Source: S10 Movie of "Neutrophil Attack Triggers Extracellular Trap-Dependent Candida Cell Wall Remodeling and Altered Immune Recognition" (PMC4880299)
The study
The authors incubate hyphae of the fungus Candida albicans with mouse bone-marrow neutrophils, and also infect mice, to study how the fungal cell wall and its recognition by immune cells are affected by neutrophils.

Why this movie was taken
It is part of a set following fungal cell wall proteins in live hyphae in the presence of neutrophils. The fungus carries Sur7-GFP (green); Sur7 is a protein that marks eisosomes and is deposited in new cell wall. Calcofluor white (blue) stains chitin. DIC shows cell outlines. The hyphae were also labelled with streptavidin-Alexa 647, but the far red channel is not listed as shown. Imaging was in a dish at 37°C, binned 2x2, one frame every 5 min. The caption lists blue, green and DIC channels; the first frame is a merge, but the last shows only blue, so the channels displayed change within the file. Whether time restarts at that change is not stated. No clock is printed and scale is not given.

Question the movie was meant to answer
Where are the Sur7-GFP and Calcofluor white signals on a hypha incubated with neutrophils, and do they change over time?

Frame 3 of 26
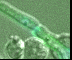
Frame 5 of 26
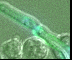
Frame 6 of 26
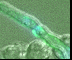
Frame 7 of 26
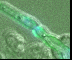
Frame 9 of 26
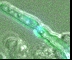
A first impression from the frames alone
Sur7 builds a collar around one compartment end and keeps it after the nearby neutrophil edge withdraws. Seen: Sur7-GFP rises on both flanks of this compartment end relative to the shaft, condenses from a knob into a round-ended strip by frame 6, then keeps its place and length to frame 25 although the first neutrophil's near edge pulls away from frame 6. Established: eisosomes are stable membrane domains, and Sur7 is needed for normal wall organisation in C. albicans. Inference: a brief stimulus, or a septum-centred programme, may leave a lasting membrane-wall reinforcement that circles the hypha and is not a one-sided contact footprint. Some enrichment was already there in frame 1, and no neutrophil-free control is shown, so the cause is open.

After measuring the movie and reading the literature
Sur7 gathers beside a septum near neutrophils
In one hypha beside neutrophils, a fungal membrane protein builds up on both flanks next to a cross-wall and is still there about two hours later, which is the recruitment the paper made this movie to show, seen here in a little more detail.

The movie follows Sur7, an eisosome membrane protein, and chitin on a Candida hypha beside neutrophils. The first reader saw Sur7 build a collar inside one compartment end and keep it after a neutrophil edge withdrew. First, the limits: this is one hypha and one septum, with no neutrophil-free partner movie, no z-stack, and enrichment already present in frame 1. Cause cannot be tested here.

The Sur7 gain is real. In S11, the green channel of the same field, signal beside the septum goes from 1.1 to 2.0 times the shaft on both of two flanks. A shaft-to-shaft control does not show this. The late part needs care: absolute collar signal peaks at frame 10 and then falls by about 16%, while the shaft falls by about 24%. Width is constant, so swelling is not the cause. Focus shifts around frames 4-8 and probably exaggerates the change from knob to strip.

Several details need correcting. The collar does not keep its length after frame 6: it grows by 22-47% under four of four thresholds, mostly by frame 10. The neutrophil loses its refractile outline and leaves ghost-like remains, through collapse or focus, and a second cell lies near the opposite flank. So a lasting mark from a brief stimulus is not shown. The facing compartment end across the septum also gains Sur7. I first read that as delayed by four frames, but the delay vanishes when each side is scaled to its own compartment, and Calcofluor shows none. Calcofluor also brightens along the whole hypha, so its collar-to-shaft ratio does not rise; this movie alone does not separate new local chitin from dye uptake or scaling.

The best explanation is the authors' own: neutrophil attack triggers local remodelling that recruits Sur7. They state it, Figure 6H shows flank strips beside a constriction with none in control examples, and Figure 6I plots the gain against a no-neutrophil group. The main rival is septum ageing, since the collar is septum-centred and present at the start, and the control septa in Figure 6H are two fixed images of unknown age. Supplementary Figures S5 and S2 carry no Sur7. In S9, Chs3-YFP gathers beside one septal spot, an indirect match.

The nearest paper is the source itself; a later review repeats its result. What is left as new is description in a single hypha: position at a septum, lengthening and persistence. Imaging septa of known age with and without neutrophils, in z-stacks, would decide whether the septum organises the response. I score this low.

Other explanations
1) Septum ageing or subapical thickening independent of neutrophils (about 18%). For: septum-centred, both sides gain, present in f1. Against: Fig 6H example control images without a collar, but these are 2 fixed images of unknown septal age.
2) Focus or optical-section change as main cause (about 7%). For: DIC focus shifts around f4-8, collar edge/centre on the lower side goes 1.14 -> 1.65 (f1-f6), edge contrast drops at f25, and the far compartment rises too. Against: signal summed across the hypha rises locally while the shaft changes little; outer width 11-11.5 px throughout. Focus probably explains part of the knob-to-strip change.
3) Calcofluor or light stress on the wall (about 5%). For: dye and light are present throughout. Against: Fig 6H/I hyphae were stained after incubation and still show enrichment.
4) Display scaling or bleed-through: rejected for Sur7 (green-only file, ratios, and a dip at the septum that Calcofluor does not share); NOT rejected for the Calcofluor rise.

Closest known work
Nearest: PMC4880299 (source; opened). Same: Sur7-GFP gain at chitin sites after neutrophil attack, with a no-neutrophil group. Left as new: only a description, in 1 hypha, of position at a septum, lengthening and persistence.
PMC5753163 (review; passages opened): repeats the Sur7 result; says eisosomes are immobile and new ones form in expanding zones such as buds. No septal time course.
PMC13232526 (Pef1; passages opened): another protein at septa and drug-damaged membrane; no Sur7 collar.
PMC12135512 (searched inside, no Sur7, eisosome or neutrophil).
PMC11482207 (hyphal swelling in macrophages; abstract only): phagocyte-linked chitin and glucan increase, not Sur7.

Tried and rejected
My own first reading of a four-frame (20 min) delay across the septum: withdrawn, it depends on the normalisation and Calcofluor shows none. Local chitin gain from Calcofluor: not shown, collar/shaft ratio does not rise. "Keeps its length": rejected under 4 of 4 thresholds. "Edge withdraws": recast as loss of outline, collapse and/or focus. Local swelling: rejected, width constant. Tip extension: not measurable, round end on crop edge. Ghost tracking by phase correlation: unreliable. S6 and S4 viewed by eye: no clear collar, neither has Sur7. Seven literature searches found no separate paper on a Sur7 septal collar after neutrophil attack.

